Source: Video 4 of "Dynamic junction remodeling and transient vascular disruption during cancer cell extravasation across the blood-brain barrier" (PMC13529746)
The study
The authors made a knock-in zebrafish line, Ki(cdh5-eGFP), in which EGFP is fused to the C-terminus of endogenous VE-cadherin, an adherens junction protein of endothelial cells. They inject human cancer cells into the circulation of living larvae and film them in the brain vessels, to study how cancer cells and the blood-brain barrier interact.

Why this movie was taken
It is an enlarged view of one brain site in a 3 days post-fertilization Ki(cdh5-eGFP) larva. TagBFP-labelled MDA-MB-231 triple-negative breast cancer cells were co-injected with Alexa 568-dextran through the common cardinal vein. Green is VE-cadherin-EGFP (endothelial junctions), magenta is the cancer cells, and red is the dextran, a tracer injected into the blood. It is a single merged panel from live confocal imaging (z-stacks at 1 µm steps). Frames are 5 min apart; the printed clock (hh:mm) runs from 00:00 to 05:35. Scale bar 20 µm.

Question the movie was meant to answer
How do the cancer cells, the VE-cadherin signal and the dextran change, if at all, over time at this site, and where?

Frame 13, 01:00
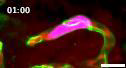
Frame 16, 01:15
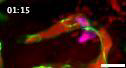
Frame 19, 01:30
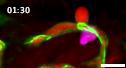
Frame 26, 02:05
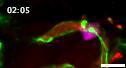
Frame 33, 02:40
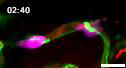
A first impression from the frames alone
A smooth dextran-filled balloon forms on the VE-cadherin ring after the burst, then deflates through a stalk. Seen: a sharp-edged dextran body about 11-13 µm wide sits on the ring from 01:20 to 01:35, as bright as or brighter than the nearby lumen, with no VE-cadherin line around it. It narrows to a stalk by about 01:40 and a stub by 01:45-02:05, leaves no halo, and a stub briefly returns at 02:15. Inference: a smooth boundary, a neck and reversible filling fit an endothelial bleb or micro-aneurysm whose membrane lies inside one cell's territory better than free plasma. It could relieve pressure while the downstream limb is narrow. Established: zebrafish brain vessels can form transient spherical endothelial protrusions ('kugeln'); whether this is related is a guess. It sits on the convex side, while the bright tumour piece lies on the concave side, so the wall may have yielded in two places.

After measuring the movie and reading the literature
Round blood-tracer ball at a torn brain vessel
In one of three filmed wounds where a human cancer cell left a zebrafish brain capillary, a smooth ball of blood tracer about 11 micrometres wide sat on the wound for at least 15 minutes, shrank to a stub and briefly reappeared; whether the vessel wall enclosed it was not tested.

What decides this finding was not available: no endothelial membrane marker was in these fish, and only projections every 5 min were released. What follows separates the visible body from its nature.

When the breast cancer cell leaves the capillary at about 01:15, dextran-positive debris scatters around the bend. By 01:20 one compact body sits on the convex side, on a clump of VE-cadherin. It is nearly circular, 10-13 um across, with no VE-cadherin outline and no cancer-cell blue. It is steady for four frames, a column at 01:40, a stub at 01:45 and almost gone by 01:55. A smaller body returns at 02:15 for one frame. The full-field Video3 shows the same event. There its brightness equals the large midline pool and exceeds the narrow lumen. The observation stands.

The count is small: clear in 1 of 3 filmed wounds. In the A549 movie a 4-6 um red ball beside the seam appears, vanishes and reappears. But an older dim patch lay nearby, the later body is lobed and partly orange, and it is brighter than the adjoining lumen signal, so leaked residue or a phagocyte fits too. None was seen in 27 of 57 A375 frames.

What holds the tracer? Loose dextran should spread from so small a ball within a frame, so a surface encloses it or the lumen feeds it (inference). Collapse towards the base and return near the same point favour a pouch. Weakened zebrafish endothelium is known to form round basal blebs that fill with dextran and can retract, and laser injury makes one at once. I prefer that reading at about even odds. Kugeln, described as independent of blood flow, match less well.

Several measurements count against it. Other red spots appear in the frame of the return. The core stays flat while lumen signal falls. The missing halo is uninformative. Vessel widths do not support pressure relief cleanly: the downstream limb was equally wide with the ball full and collapsed, and although it was narrowest at the return, the upstream limb was too. Two separate breaches are not shown.

The main rival is plasma in a cleft beside an open junction. The paper's text reports dextran leakage and repair but not this ball. Its figures could not be opened and may show it as leakage. A repeat in Ki(cdh5-eGFP);Tg(kdrl:ras-mCherry), a cross the authors have, with far-red dextran and z-sections would decide it.

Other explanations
1. Leaked plasma in a tissue cleft beside an open junction, fed by the lumen until it reseals (about 28%). For: dextran leak at 01:15, the paper's own reading, VE-cadherin condensing at the base, other red spots at the 02:15 return. Against: near-circular smooth edge; leak patches elsewhere are ragged and persist from 01:15 to 01:45.
2. A neighbouring cell, or a tumour-cell ghost or bleb, made permeable and filled with dextran (about 12%). For: patchy cell-like filling in Videos 3 and 5; steady brightness. Against: B near zero, stays on the junction, collapses to it, returns.
3. Dextran-laden phagocyte or debris (about 6% here, higher for Video5, where the body is bright, two-lobed and partly orange). Against here: full size within 5 min, does not leave, shrinks in place.
4. Kugel (about 2%): described as not driven by blood flow and without cytoplasm. Timing and tracer filling match poorly; tracer content of kugeln was not checked.
5. End-on vessel or display artefact (about 2%): no vessel there before or after, no VE-cadherin outline, present in both renderings.

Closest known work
Nearest, opened: PMC7603353 (passages). Marcksl1-overexpressing zebrafish endothelium makes spherical basal blebs that fill with dextran and often retract; reduced heartbeat normalises blebbing; laser weakening of the cortex of a 3 dpf trunk vessel gives a bleb at once. Same: round, abluminal, tracer-filled, retracting, after local weakening. Different: genetic, drug or laser cause, mostly trunk vessels (hindbrain also), membrane marked, no tumour. What is left as new: a similar-looking tracer ball at a tumour exit wound in one brain vessel, membrane unproven.
PMC10110397 (opened): kugeln, spherical abluminal protrusions of cerebral vessels. Different: not flow driven, no rupture or tumour.
PMC4277486 (opened by keyword): cancer-cell extravasation in zebrafish; no dextran sac in the passages returned.
PMC9944300 (abstract only): inverse blebs and giant vacuoles in Schlemm's canal; similar physics, different tissue.
PMC10561694, PMC6699134 (abstracts only): microclots and endothelial plugs in extravasation; no balloon in the abstracts.
The original kugel paper (Kugler 2019) was not retrieved.

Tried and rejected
Missing halo as proof of re-entry: diffusion within 5 min would hide it. 'Brighter than lumen' as concentrated dextran: main movie near saturation; in Video3 it only matches a large pool. Pressure relief: widths give no consistent relation in either direction. Video5 as a clean repeat: downgraded to ambiguous. The first red count mixed in vessel pixels and was replaced by component tracking. The halo script stopped with an error after 02:15. Figure 3 could not be opened.

